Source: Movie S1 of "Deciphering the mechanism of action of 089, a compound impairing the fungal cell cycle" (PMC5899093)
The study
The authors investigate how 089, a small synthetic molecule with antifungal activity, acts on fungi, using budding yeast and then pathogenic species, including the mould Aspergillus fumigatus.

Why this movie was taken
It is one of four independent replicates of 089 treatment (S1-S4); S5-S8 are the matching DMSO solvent controls. A. fumigatus A1160 expressing GFP-labelled histone 1 (H1-sGFP) was grown from conidia for 6 h in Sabouraud medium at 37 °C, so that conidia could germinate, then given 0.4 mM 089. Single panel: green is H1-sGFP, which marks nuclei, over a grey transmitted-light-type image. The paper says elsewhere that 089 particles are themselves autofluorescent; their colour is not stated. The file has 10 frames. Timing is unclear: the methods and supplement say one image per hour over 6 h, while the main text says every 10 min starting after 90 min of treatment. No clock or scale bar is visible in the frames checked.

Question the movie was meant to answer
What happens to the growth and shape of germinated cells, and to the number of their nuclei, during exposure to 089?

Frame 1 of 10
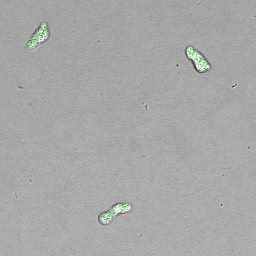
These three *Aspergillus fumigatus* cells have left dormancy and begun polarised growth: each is an elongated, stubby germling, and the lowest one shows a rounded end, probably the swollen conidium, continuing into a short, bent germ tube. In this mould, a conidium normally takes up water, swells evenly, then chooses a site where actin and secretory vesicles deliver membrane and wall-building enzymes. Turgor drives the soft new tip outward as a tube. Nuclei meanwhile divide without immediate cell division, so one germling comes to share several nuclei, which spread along the tube to support its growth. The experiment asks whether 089 uncouples or halts these processes, with germling length and shape reporting tip growth and H1-sGFP, a chromatin-bound histone, reporting nuclear number.

The nuclei are already abnormal here in how they appear. In the first frames of DMSO movies S5-S7, H1-sGFP sits in compact, countable nuclei, about seven to nine in the clearer germlings, with dark cytoplasm between them. Here fine speckled signal fills almost the whole of each cell, including the tube, as it does in 089 replicates S2 and S3. Histone may have left the chromatin, or nuclear signal may be lost or swamped by cell autofluorescence or by 089 taken up inside; this frame cannot separate them. The short, broad shape is less telling, because some DMSO germlings start just as stubby.

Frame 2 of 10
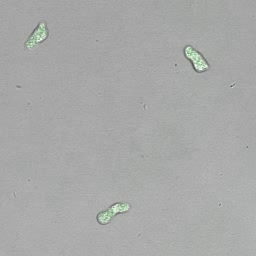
The germlings did not extend over this interval. All three keep the same length, width and bend, with end-to-end distance steady to within about 2%, and the small shift they share with the surrounding debris is stage drift; no tip advanced and no new branch or second germ tube appeared. A short frame interval does not explain this: in DMSO movie S7, a germling of similar shape lengthens by roughly 15% between its own first two frames. Tip growth here is therefore already stalled, whichever of the two stated frame intervals is right.

The cells have not visibly burst or shrunk. Their outlines remain smooth and filled, so the walls are probably intact, though this does not show that the cells are metabolically active. The H1-sGFP channel still resolves no discrete nuclei. Its speckle is softer, but the whole image softens while average signal in the cells barely changes, so nuclear division can be neither scored nor excluded.

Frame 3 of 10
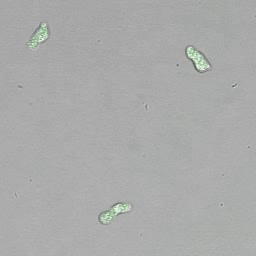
The germlings again neither lengthened nor widened: all three keep their outlines, including the lower cell's bent tube and rounded end, and only drift together with the debris. The lack of widening is informative. If 089 had only scrambled polarity, by disturbing actin or vesicle targeting, while wall and membrane delivery continued, the tips or cell bodies would be expected to swell. Swelling after extension stops does occur in this mould: olorofim, which blocks pyrimidine synthesis, halts germling extension while gradual swelling continues (PMC13251371). Here surface expansion seems to have paused as a whole, perhaps through low energy supply, reduced turgor or blocked secretion, which this movie cannot tell apart.

Two unchanged intervals strengthen the case for a stall, since DMSO germlings visibly extend in each of their first two. Those controls also favour the shorter spacing: their nuclei only about double over nine intervals, and *A. fumigatus* nuclei elsewhere divide every 45-60 min (PMC13251371), which fits roughly 10 min per frame and not one hour. H1-sGFP still shows cell-wide speckle without countable nuclei, and its small texture changes do not indicate division.

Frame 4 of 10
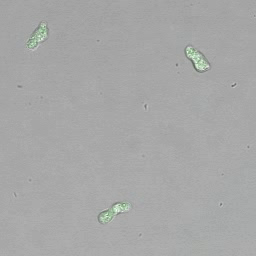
The germlings still show no tip extension: after the shared drift is allowed for, each keeps its length, and the lower one keeps its rounded end and bent tube. These cells had already established an axis, so a delay in choosing a growth site no longer explains the stall well. More probably, delivery of membrane and wall material, or the turgor and energy behind it, is too low to move the tip.

The germling with the tapered end now has a clearer waist and a rounder opposite lobe, and the lower germling's neck looks narrower at the same time, although neither has lengthened. The dark margins of all three cells also fade together, so a focus change best explains both outlines, because a stiff wall rarely remodels without growth; a small local loss of turgor is a weaker alternative and would need to persist. The walls look intact, with no leakage or collapse. H1-sGFP remains cell-wide and grainy, with no separate nuclei, so nuclear number cannot be compared with the growth arrest.

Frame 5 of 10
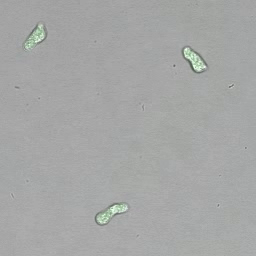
The germlings remain arrested: all three keep their length and bend, and no tip, branch or second germ tube has emerged. The waist in the germling with the tapered end has become shallower and its opposite lobe less round, while the lower cell's neck also looks smoother. Because the cell edges and the debris changed contrast together, a focus change explains these outlines best. The local turgor loss considered in the last note is therefore less likely.

The cells still stand out strongly from the medium, with continuous dark margins and filled interiors. A lysed hypha usually empties into a pale ghost, so these germlings have probably kept their cytoplasm. That fits growth arrest without bursting, but a dead cell with an intact wall could look the same. H1-sGFP still forms cell-wide speckle with no separable nuclei, and its apparent brightening follows the same contrast change, so it is not evidence of histone accumulation, 089 uptake or division.

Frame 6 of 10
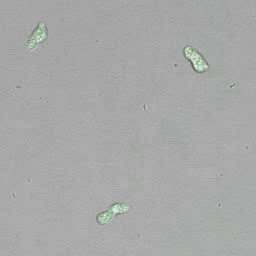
The germlings still do not extend: each keeps its length after the shared drift, and no branch or second germ tube has formed. The lower germling again looks pinched between its rounded end and its tube, but this is unlikely to be division. *Aspergillus* normally divides its hyphae with a septum, a cross-wall built inward from an outer wall that stays nearly straight, and no cross-wall is visible here. The debris also changed contrast, so focus probably exposes a neck left from germ-tube emergence.

The upper-left germling's lower end has become grainy and less sharply bounded, as its margin was in frame 4. The small dark specks at the right-hand germling's blunt end are not new: they were there in the first frame and mark a lasting feature of that end, perhaps a granule or wall fold, not fresh damage. Neither cell has emptied. H1-sGFP still reveals no countable nuclei, so the movie supports growth arrest but not yet a nuclear-cycle arrest.

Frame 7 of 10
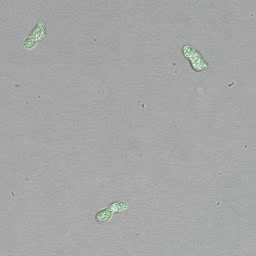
The germlings remain arrested, and elapsed time now makes this firmer: even at 10 min per frame, six intervals make an hour, over which a germling in DMSO movie S7 grew to about two and a half times its first length. The slow-growth explanation is therefore weak, and the contrast with the controls supports 089 treatment as the cause.

The outlines change more than the cells do. The upper-left germling's waist and the lower germling's neck are both at their sharpest so far, while its dark outer margin fades; because both cells change together and neither alters in length by more than about 2%, focus explains this better than constriction. The upper-left cell's grainy end is clearly bounded again, so wall damage there is unlikely. The dark specks at the right-hand cell's blunt end persist. No cross-wall is visible at the lower neck, consistent with a fixed junction between conidium and tube.

A small round body in that tube, already faintly visible before, is sharper now. It could be a vacuole, lipid droplet or internalised 089 particle; its size and contrast do not identify it as a nucleus. H1-sGFP still gives no nuclear count.

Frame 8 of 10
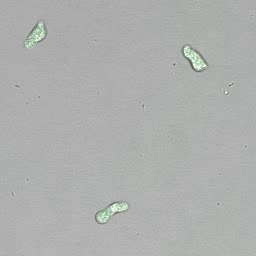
The germlings are still arrested. There is almost no drift over this interval, so the comparison is cleaner than before: all three cells end where they did, and all three gain only a sharper dark margin. Arrest without swelling means the wall is neither expanding at the tip nor yielding elsewhere, as expected if secretion or the turgor and energy behind it remain low.

The lower germling's neck now looks broader and joins conidium to tube smoothly, and the upper-left cell's waist has become a shallow notch. Walls would not refill that quickly without growth, so focus explains both, and the earlier pinch was exaggerated. No cross-wall is visible at the neck, but a thin septum could escape detection, so whether the two parts share cytoplasm is open. The round body in the tube is no longer distinct, so it is weak evidence for a vacuole or 089 particle. A small refractile particle appears in the medium, away from the cells, and cannot be identified.

The walls remain continuous and the interiors filled, but this does not show that the cells are alive. H1-sGFP still resolves no nuclei.

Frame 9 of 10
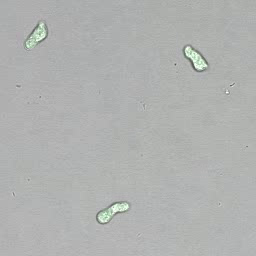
The germlings remain arrested: after a small shift shared with the debris, all three keep their length and bend, with no new tip or branch. Even at the shorter proposed spacing, this makes about 80 minutes without visible extension, so a brief pause in secretion is now less likely than a sustained block, although the movie cannot show whether it is reversible.

All three germlings show strong dark margins, and the upper-left one keeps the same shallow notch as in the previous frame. Its waist has varied across the movie without growth, so it is probably a fixed wall contour seen at changing focus. The right-hand germling keeps its side notch, also consistent with a wall that is not remodelling.

No large clear vacuole has opened in any cell. This differs from *A. fumigatus* hyphae given liposomal amphotericin B, which also stop growing quickly but fill with vacuole-like bodies within about 45 min (PMC12884456). H1-sGFP still resolves no nuclei.

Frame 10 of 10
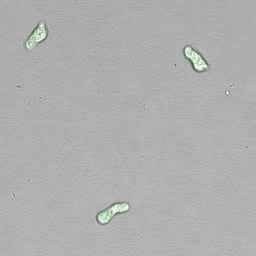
The germlings end the movie still arrested: all three keep their length, width and bend, moving only with the debris, and no tip, branch or second germ tube has formed. Nine intervals cover at least 90 min at the shorter proposed spacing, and end-to-end length has changed by no more than about 2%. Over the same number of frames a germling in DMSO movie S7 roughly tripled in length, and others put out second tubes, so the block very probably comes from 089 and not from the strain, medium or imaging. It may lie in secretion, energy or turgor. No extension was seen even in the first interval, so the movie cannot show how quickly 089 acted.

The lower germling's tube looks paler than its rounded conidial end, as it has since the first frame. This steady difference could reflect different cytoplasm or simply different cell thickness, and does not show histone moving between them. The walls remain continuous and the cells filled, so the arrest involves no visible lysis, but survival is untested. H1-sGFP never resolves countable nuclei, whereas visible nuclei roughly double in the controls; here there is no sign of an increase, but no count either.

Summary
*Aspergillus fumigatus* germlings normally extend by delivering membrane and wall material to a soft tip, which turgor pushes outward, while their nuclei divide within shared cytoplasm. Here, three short germlings had already polarised by frame 1, after 6 h of germination plus an uncertain period in 089. From frame 1 to frame 10, none widened, branched or formed a second germ tube, and length changed by no more than about 2%. In DMSO movies S5-S7, germlings extend from frame to frame; one in S7 roughly triples in length, and some form second tubes. Control nuclei about double over nine intervals, which fits about 10 min per frame, since *A. fumigatus* nuclei divide every 45-60 min elsewhere (PMC13251371); hourly frames would also overrun the stated 6 h. Waists and necks came and went without growth, sharpest in frames 4 and 7, so focus explains them better than remodelling. The cells stayed filled and bounded, without visible lysis. Failed secretion, low energy or low turgor could each explain the arrest; the movie does not separate them or show survival.

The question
For growth and shape the answer is clear in these three cells: lengths and bends stay the same from frame 1 to frame 10, with no new outgrowth, swelling or collapse. Controls S5-S7 grow throughout, and 089 replicates S2 and S3 also show no visible extension, so attribution to 089 is well supported. For nuclear number the answer is partial. The controls show compact nuclei that multiply; here no compact nucleus is seen in any frame, so nothing indicates an increase, but cell-wide speckle cannot give a count or prove a nuclear-cycle arrest. Because no extension is seen even in the first interval and no untreated period is included, the onset of arrest is not recorded.

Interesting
First, histone signal fills whole cells from frame 1, while DMSO germlings carry it in compact nuclei. Histone could have left chromatin, or autofluorescence or 089 could mask nuclei. In other work, loss of a fluorescent histone precedes membrane leakage in dying peroxide-treated *A. fumigatus* conidia (PMC10871163), so nuclear breakdown is a reasonable guess. The contrast with the controls is certain; the cause is not, and display settings may differ between movies. Average signal falls only about a tenth during the movie; its smoother look later is probably video compression. DNA staining, plus 089-treated cells lacking GFP, would test this.

Second, germlings of different shapes all show no growth and no swelling, suggesting a block in a general requirement rather than in one stage of germination. A filled outline does not prove life: under liposomal amphotericin B, growth stops within 15 min but only about a fifth of hyphae lyse, after more than 4 h (PMC12884456). Secretory-vesicle, ATP and turgor reporters, followed by drug washout and viability staining, would identify the block and its reversibility.

Third, the lower germling's tube looks paler than its conidial end throughout, so this is not a change during the movie. Cytoplasm could differ between them, perhaps across an unseen septum, but thickness is an equally good explanation. Confidence is low; z-stacks, wall staining and photobleaching would test it.

